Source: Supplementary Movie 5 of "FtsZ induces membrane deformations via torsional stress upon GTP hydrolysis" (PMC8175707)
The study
The authors add the bacterial division protein FtsZ to the outside of deflated giant lipid vesicles (GUVs) made of E. coli lipid extract, pull soft lipid tubes from them with optical tweezers, and test how the protein acts on the membrane. There are no living cells in this assay.

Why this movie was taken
It shows the mechanical test. A tube runs between a weakly surface-attached GUV and a streptavidin-coated bead (1.71 µm) held in the optical trap. A piezo stage moves the GUV back and forth (amplitude 3 µm, 1 Hz; recordings last 60 s) while the trap records force on the bead. Only red is seen; it should be the membrane dye ATTO655-DOPE. FtsZ-YFP-mts, the membrane-binding FtsZ used in these tests, is not visible in this channel; the text does not say outright that this tube carries it, but it probably does. Spinning disk confocal, single panel. Frame interval and scale are not given, and nothing is labelled in the frames.

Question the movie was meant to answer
How does the tube respond, in shape and length, when one end is moved back and forth?

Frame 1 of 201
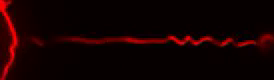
A soft lipid tube, probably coated with FtsZ-YFP-mts, already holds a wavy, spring-like shape along the stretch nearest the bead, while its middle runs almost straight. The membrane dye shows the three mechanical parts: the GUV's edge, the thin tube drawn from it, and the trapped bead as a faint ring at the far end. The GUV is a lipid reservoir. In a bare tube, membrane tension and bending stiffness set the radius; the tube stays straight under tension, and when its ends approach, lipid normally flows back into the vesicle rather than the tube buckling. FtsZ, a GTPase, assembles into curved filaments that the mts anchors to the membrane, here on the tube's outside. Such filaments could impose curvature and twist, turning the tube into a coil.

The regular zigzag, with several turns in a row, fits a coil seen in projection, though one plane cannot prove a helix or exclude buckling of a slack tube. The uneven winding suggests patchy coating or uneven strain. Near the GUV the tube fades and reappears as a short slanted piece, probably because it leaves the focal plane. Moving the GUV will test whether the turns open and close like a spring or the tube simply exchanges lipid with the vesicle.

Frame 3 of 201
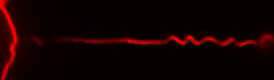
The GUV has not yet visibly pushed or pulled on the tube: its edge and the bead keep nearly the same separation, so the spring test has barely begun. What the interval does show is that the wound stretch holds its shape. The same turns stay in the same order beside the bead, with unequal spacing preserved, while the straighter middle loses its faint bends and flattens.

A slack, fluid tube would be expected to change its bends from moment to moment, so this persistence favours a set shape, probably held by an FtsZ filament scaffold, over passing thermal buckles. The middle, perhaps more thinly coated, probably just fluctuates as a soft membrane does, although a slight rise in tension could also flatten it. The turns end up slightly closer to the bead, but the shift is too small to count as compression.

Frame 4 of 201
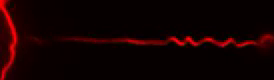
The tube keeps its wound shape, and the stage has still not visibly loaded it, since the GUV edge and the bead hold their separation. The coiled stretch slips very slightly back toward the GUV, with the turns keeping their order and uneven spacing. This reverses the small drift toward the bead noted earlier, so that drift was probably jitter or thermal motion rather than the start of compression.

The turns seem to move together instead of each changing shape, as expected if a filament scaffold, probably FtsZ, stiffens this stretch. Over so short an interval, though, the evidence is weak. The last turn before the bead, broken in the previous frame, now reads as a nearly continuous line, while the slanted piece near the GUV dims. Both probably reflect membrane moving through the focal plane, which would fit a tube that winds in depth but does not prove a helix.

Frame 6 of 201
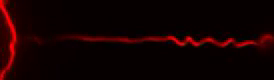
The soft middle of the tube moves sideways while the wound stretch holds its form, so the two stretches still behave differently with no visible load from the stage: the GUV edge and the bead keep their separation. Where the middle meets the first turn, the membrane had stepped abruptly up into the crest; now it runs in level with it, and a shallow bend lies farther toward the GUV. The crest itself and the turns beyond it barely move.

This is probably thermal bending of a more flexible, perhaps more thinly coated segment, checked where it joins a stiffer one. A turn unwinding at the edge of the coil is also possible, but the unchanged crests argue against the whole coil opening. The last turn before the bead breaks and partly rejoins, and the slanted piece near the GUV brightens and dims again in place, which suggests small movements in depth, not remodelling.

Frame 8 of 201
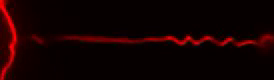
The tube remains essentially unloaded and keeps its set shape: the GUV edge and bead hold their separation, and the same turns sit in the same order with the same uneven spacing. The crests shift only by about as much as they jitter between neighbouring frames, so nothing here counts as the coil opening or closing. This adds modestly to the case for a stiffening scaffold, probably FtsZ filaments.

The shallow bend in the middle also persists, so that stretch may be less freely fluctuating than I suggested, although the interval is short.

Near the GUV, the slanted piece of membrane brightens steadily without changing its tilt, probably because it rises into the focal plane. Its slope resembles one limb of a turn, so the winding may not be confined to the bead end. A simple kink where the tube leaves the vesicle would look the same, and the dim gap beside it hides the connection.

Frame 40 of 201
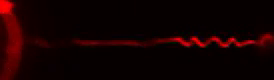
The tube now answers the stage like a spring. The test opens with a pull: at frames 9–10 the GUV retreats, the coil lengthens and the middle draws straight. The first push follows, with the GUV nearest the bead at frames 13–14. Since then the GUV has cycled about every 7 frames. On each approach the turns near the bead crowd together and steepen; on each retreat they spread and flatten without disappearing. Frame 40 catches the fifth advance, with the GUV rim smeared by its own motion and the coil partly closed.

The same four crests return after every stroke to within a small fraction of their spacing, so the deformation is largely reversible. A bare tube would normally return lipid to the vesicle, and passing buckles should not reappear in place. This strengthens the case for an elastic scaffold, probably FtsZ filaments storing bending and twisting energy, though some lipid exchange remains possible.

The coil takes up about two fifths of the length change, close to its share of the tube's length, so the whole tube yields and not just the visible spring. The middle straightens under extension and bends when compressed, so I probably erred in calling it simply soft: it may carry shallower turns. The slanted piece travels with the GUV, supporting winding there too, though a neck kink still fits.

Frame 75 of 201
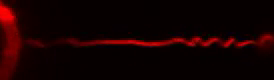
The tube remains an intact spring, but its coil has tightened. The four crests keep their order, and repeated loading has not unwound them. Yet at frame 75 the middle two crests lie nearer the bead than at frame 40 although the GUV is slightly farther away, and fully stretched coils show the same shift. Taking the bead as a ruler, it is roughly half a micrometre. The scaffold, probably FtsZ filaments, may be sliding or rearranging to a shorter set length.

The winding also looks more three-dimensional. From about frame 51 the limbs that rise toward the bead are the brighter ones in most turns and the returning limbs fade, giving parallel slanted strokes; earlier the outer turns showed both limbs about equally, or the opposite limb more strongly. A helix cut by a thin optical section would look like this, because its front and back limbs lie at different depths, and the switch probably means the coil rolled or changed depth. Handedness stays unknown without knowing which side is in focus.

Near the GUV the membrane forms a shallow wave, so a neck kink alone no longer explains the slanted piece. The middle develops a broad turn at compression and flattens on extension. The coil now takes about a third of the stroke; the middle's visible bends seem too shallow to absorb the rest, suggesting hidden winding in depth or some lipid exchange.

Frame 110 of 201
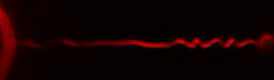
The coil keeps its elastic memory after many more strokes. On matching advances, the four crests beside the bead sit almost where they did at frame 75, so the earlier tightening has largely levelled off and the scaffold, probably FtsZ filaments, still releases stored strain on each stroke.

The coil does not follow the same path in both directions. At a similar GUV position its crests lie closer to the bead while the GUV advances than while it retreats, and for the middle crests the gap is about a third of their whole excursion. Part of the response is therefore dissipative, probably from viscous drag, lipid flow or filament sliding.

The load is shared along the tube. Displacement grows from almost nothing at the bead-side crest to nearly the full stroke at the slanted pieces near the GUV. If the vesicle mainly absorbed and returned tube lipid, its edge should overtake those pieces; instead they travel with it, so I now give lipid exchange less weight, though membrane could still slide through a fixed scaffold.

The middle forms a pronounced broad turn at full compression, and its GUV-side part dims, then becomes a bright, nearly straight line when stretched. It probably winds out of the focal plane, making it a shallower, partly hidden spring.

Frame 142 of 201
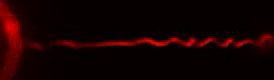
The spring is intact and, over this interval, its coil holds a steady set length. At frame 142 the GUV is retreating, so the coil is slightly more open than at frame 110, which caught an advance. Compared with earlier retreats at the same GUV position, the four crests have moved little, so most of that opening belongs to the stroke's own loop and not to a new distribution of strain.

What is changing is the stretch where the middle meets the coil. It now forms a distinct crest and trough that continue the winding. The turn is well formed on other retreats too, including one stroke earlier, shallows when the GUV pulls away and deepens again on each approach. It probably has a longer, softer pitch than the coil, perhaps from a looser FtsZ scaffold, though rotation of the tube could add to its changing depth.

The coil remains more closed on advance than on retreat at the same GUV position, so the tube still loses some energy on each cycle, from viscous drag, lipid flow or filament rearrangement.

The slanted piece still travels with the GUV edge over nearly the full stroke, again giving no clear sign of bulk tube uptake.

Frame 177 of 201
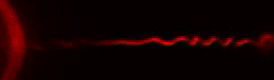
The tube is still a working spring, but its coil has tightened again, in a step. Between about frames 149 and 157 the three outer crests moved toward the bead and did not return. The shift is largest at the outermost, several tenths of a micrometre taking the bead as a ruler, and smaller at the next two; the crest beside the bead hardly moved. The same offset appears at full extension, so it is not just the phase of the stroke. FtsZ filaments probably slid or rearranged there, although rotation of the tube could change the projection.

The turn where the middle meets the coil has deepened with it: a clear crest and trough under compression, and a trough that now stays visible at full extension, where it was much shallower before. The winding has spread toward the GUV.

No crest has been lost, so the repeated load has not broken the scaffold. At similar GUV positions the coil remains more closed on advance than on retreat. A coil that merely lagged would show the reverse; a more dissipative middle in series with it could explain this.

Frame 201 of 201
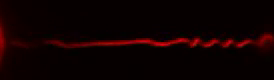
The tube ends the recording as a working spring with some internal loss. All four crests beside the bead survive, and the turn gained where the middle joins the coil still opens and closes without vanishing, so the tightening seen at frame 177 has held without visibly progressing.

The advance–retreat difference persists. At the same GUV position the coil's crests lie closer to the bead on advance, and at closest approach, when the GUV nearly stops, the coil has already begun to reopen. The coil therefore runs slightly ahead of the imposed motion, as expected for an elastic element in series with a slower-yielding part of the tube.

The middle behaves differently from stroke to stroke. In the compression around frames 181–183 it dims almost from view between the coil and the GUV, on advance as well as retreat, yet in the advance at frame 195 it is bright and straight. Its winding probably swings in and out of the focal plane, and its shape alone does not separate advance from retreat.

This fits an FtsZ-supported winding, probably slowed by viscous drag, lipid flow or filament sliding. Tube rotation remains possible, and shape alone cannot give stiffness; that needs the trap force.

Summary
The GUV supplies lipid to a tube held by the trapped bead. FtsZ-YFP-mts, probably bound outside, would form curved filaments that bend and twist the membrane into a coil. This movie shows only the membrane dye.

In frames 1–8 the tube is unloaded, and four crests beside the bead keep their order and uneven spacing. From frame 9, starting with a retreat, the GUV oscillates about once every 7 frames, for roughly 27 strokes. If the stage ran at the stated 1 Hz, that is about 27 s.

On each approach the turns crowd together, and on each retreat they reopen. The middle straightens and bends too, while the slanted pieces near the vesicle travel with it. The coil tightens gradually between about frames 40 and 90, holds, then tightens again in a step near frames 149–157 and holds to the end. A turn where the middle meets the coil deepens over the same period. At frame 201 all four crests survive. The tube behaves like a spring, but it has not kept exactly its starting shape.

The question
The tube takes up the imposed motion mainly by closing and opening its winding. Compression crowds the turns and bends the middle; extension spreads and flattens them without erasing the coil. Displacement grows from nearly zero beside the bead to nearly the full stroke near the GUV, close to a uniform stretch, arguing against bulk lipid uptake as the main response. The coil takes about two fifths of the stroke early and nearer a third later.

The movie answers the question clearly for end-to-end length and visible shape, but only partly for mechanism. Contour length is uncertain where the tube leaves focus, no bare tube is cycled, FtsZ is unseen, and stiffness requires the trap force. The study's Supplementary Movies 3 and 4 support FtsZ as the cause of the shape: initially straight tubes bend or coil as a second label, presumably the YFP of FtsZ, gathers on them.

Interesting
First, the winding tightens lastingly. At frame 201 the outer crest lies more than a micrometre nearer the bead than at frame 1, taking the bead as a ruler, although the GUV is farther away, and the middle has gained a turn. Filaments may slide, add or rearrange under cycling. I am fairly sure of the shift, less of the cause, since rotation could contribute. Compare cycled and uncycled tubes in three dimensions, with and without GTP turnover.

Second, advance and retreat differ: at matched positions the coil is more closed on advance, by about a third of the middle crests' excursion, from at least frame 41 to the end. A dissipative middle in series with an elastic coil could explain this. I am confident of the difference, less of the cause. Vary frequency and compare force with shape.

Third, pitch is uneven, tight beside the bead and shallow in the middle, possibly reflecting patchy FtsZ; in Movie 3 a labelled stretch coils beside a nearly straight, mostly unlabelled one. Image YFP and membrane together here. Parallel bright limbs suggest a helix, but the brighter limb in the outer turns switches near frame 51 and the pieces near the GUV slant the other way, so handedness needs fast z-stacks.

